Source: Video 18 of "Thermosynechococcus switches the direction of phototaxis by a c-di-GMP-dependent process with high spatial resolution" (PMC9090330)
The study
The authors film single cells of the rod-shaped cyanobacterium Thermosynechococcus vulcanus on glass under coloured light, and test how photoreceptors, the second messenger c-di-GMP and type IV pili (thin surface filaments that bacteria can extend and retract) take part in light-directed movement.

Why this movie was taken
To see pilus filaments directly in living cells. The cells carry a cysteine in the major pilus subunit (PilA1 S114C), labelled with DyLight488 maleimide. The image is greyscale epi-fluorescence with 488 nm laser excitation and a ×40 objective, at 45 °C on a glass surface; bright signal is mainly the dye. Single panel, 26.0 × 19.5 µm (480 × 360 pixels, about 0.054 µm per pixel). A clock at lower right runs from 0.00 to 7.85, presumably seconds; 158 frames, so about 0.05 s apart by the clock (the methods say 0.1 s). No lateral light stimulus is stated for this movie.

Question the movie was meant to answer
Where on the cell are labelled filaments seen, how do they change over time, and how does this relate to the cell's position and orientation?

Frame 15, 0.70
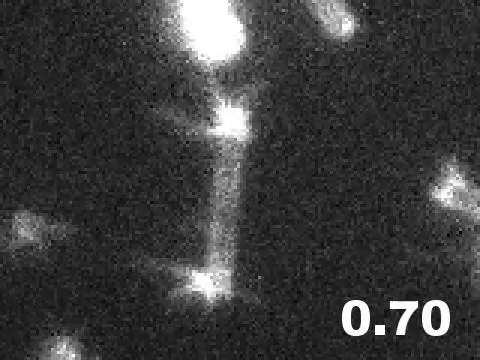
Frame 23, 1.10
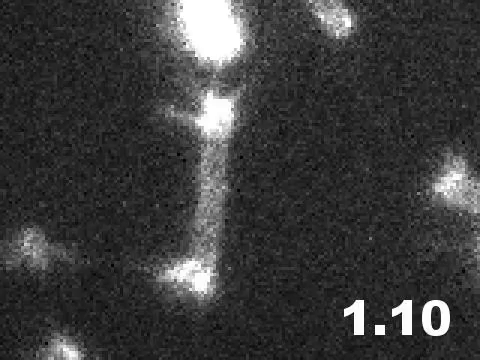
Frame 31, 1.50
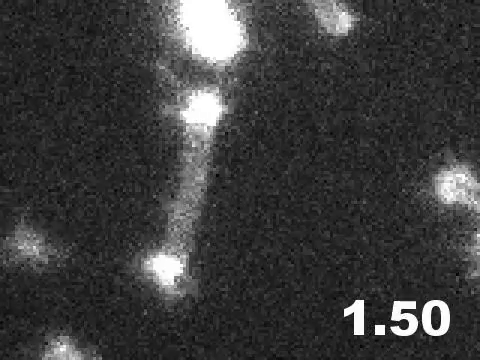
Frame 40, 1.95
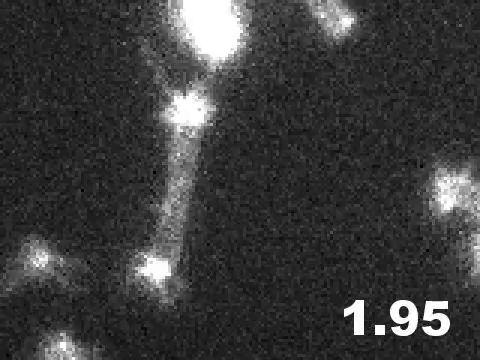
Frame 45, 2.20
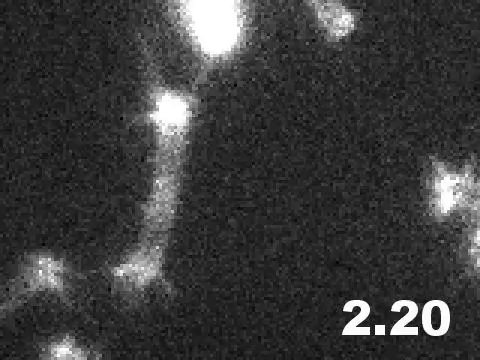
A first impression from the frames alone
One visible pilus has a nearly fixed tip while its pole is drawn about 3 µm onto it. Seen: the filament first moves forward with its base. Its tip then stays within a few tenths of a micrometre while the pole closes on it, until only a stub remains. Established: an attached type IV pilus that retracts pulls its base toward the tip. Inference: this is a nearly complete grip, retract and pull cycle lasting over 1 s, and its rate of about 2 µm/s sets the early walking speed. Caveat: the filament flickers and briefly looks forked, so a bundle or a hand-over between two pili is possible.

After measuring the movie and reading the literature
A pilus tip stays put while pole approaches
In one filmed cell, a hair-like pilus keeps its far end at one spot on the image while the cell end moves 2 to 3 micrometres towards it, as expected for the attach-and-pull cycle that the paper describes and marks with an arrowhead on this very filament.

Type IV pili move bacteria by extending, gripping and retracting. If a pilus grips the glass, its tip should stay still in the image while the cell comes to it; if it retracts unattached, the tip should travel towards the cell. The test that would prove the mechanism, a mutant without the retraction motor, is not among the movies, and touch and force cannot be read from this kind of image. What can be judged is the motion of one filament in one cell.

I fitted the leading filament of the upper pole as a line with a step end, subtracting flanking light to remove the glow of the bright cell above. Between frames 11 and 28 the tip stays at x = 152 px with a median deviation of 1.1 px, about 0.06 um, and no detectable drift, while the pole moves at about 2 um/s by the clock. The pole closes 2.4 um by frame 31 and 3.0 um by frame 39, though beyond about frame 32 the filament merges with the saturated polar spot. The fit scores near zero without a filament and recovers most planted tips; one background frame in six misled it repeatedly. Two cruder trackers instead followed the pole, but they had locked onto the polar flare, and one failed its planted test. In frames 1 to 10 the tip swings by up to 18 px, so searching, or more than one pilus, is possible there.

In the TIRF movie of another sideways-moving cell, two of three measured ends were stationary and one moved at 2.1 um/s. Only one of the stationary ends had a clearly approaching pole. Two further movies were only viewed.

The best reading is an anchored pilus, or small bundle, that shortens and helps to pull. The claim that it sets the walking speed goes too far: the other pole advances at a similar pace, and once the filament is used up the pole moves faster, at 2.9 to 3.8 um/s, and crosses the former tip position. Other pulls must act. Speeds also depend on trusting the clock over the Methods' 0.1 s interval.

The source paper already contains the event. Figure 8C uses this movie at 0.60 and 1.35 s with an arrowhead on this same filament, shorter in the second image and with its tip nearly in place. The text concludes that extension, attachment and retraction cycles guide movement. Similar labelled-pilus pulling is published for Sulfolobus. What remains new is one numerical trace, a check of the authors' claim and not a new phenomenon.

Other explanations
(1) Bundle or hand-over between pili sharing one attachment zone: about 35% that more than one filament is involved at some point, most likely in frames 1-10 where the tip swings 18 px in y. This is a variant of anchored pulling, not an exclusive alternative; the resolution cannot decide it. (2) Anchored pilus passively reeled in or slack while other pili move the cell: about 12%; the lower pole's equal pace and the faster motion after merging allow it, the straight look and steady shortening weigh mildly against. Not tested. (3) Free retraction with a false fixed tip because its rate happens to match cell speed: about 5%; it would have to hold through pole speeds of 1.3-2.3 um/s (windows of). A moving end is recognisable in Video 20. (4) Fixed edge from the bright cell's halo: about 3%, against it the late-frame controls, with the caveat that some planted tips overshot.

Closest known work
Nearest: PMC9090330 (the source, opened): same filament, movie, figure and mechanism. What is left as new is only a numerical tip-and-pole trace of one filament. PMC11178785 (opened, passages): dye-labelled Sulfolobus pili, cells move forward as seemingly tip-attached pili retract; same event, different organism and no PilT. PMC12288463 (opened, passages): review with the grappling-hook model, citing the source for pili extended asymmetrically from both poles in perpendicular movement. PMC13203629 (opened, passages): review describing Skerker and Berg 2001 (Pseudomonas, about 0.5 um/s) and citing Tala 2019; originals not read. PMC11868832 (opened, passages): Pseudomonas pilus visualisation and twitching tracking, no fixed-tip trace in the passages seen. PMC5488941 could not be opened.

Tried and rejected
Drift, repeats and splices do not explain it. The simple x-kymograph was ambiguous because of the halo. Ray tracker without halo correction, angle fit starting too near the pole (its tip slope for frames 11-31 was -2.77 um/s, following the pole, because it locked onto the polar flare) and Hessian ridge tracker (tip slope -1.81 um/s for frames 11-30; it never left the pole and failed its planted control) were discarded. Their numbers point the other way and are reported for that reason. The flank-subtracted fit passed most controls, and the coarser edge trace agrees with it (tip -0.15 um/s [-0.28, 0.01], frames 11-30). Halo alone rejected as the source of the edge. "This filament sets the walking speed" rejected as stated.

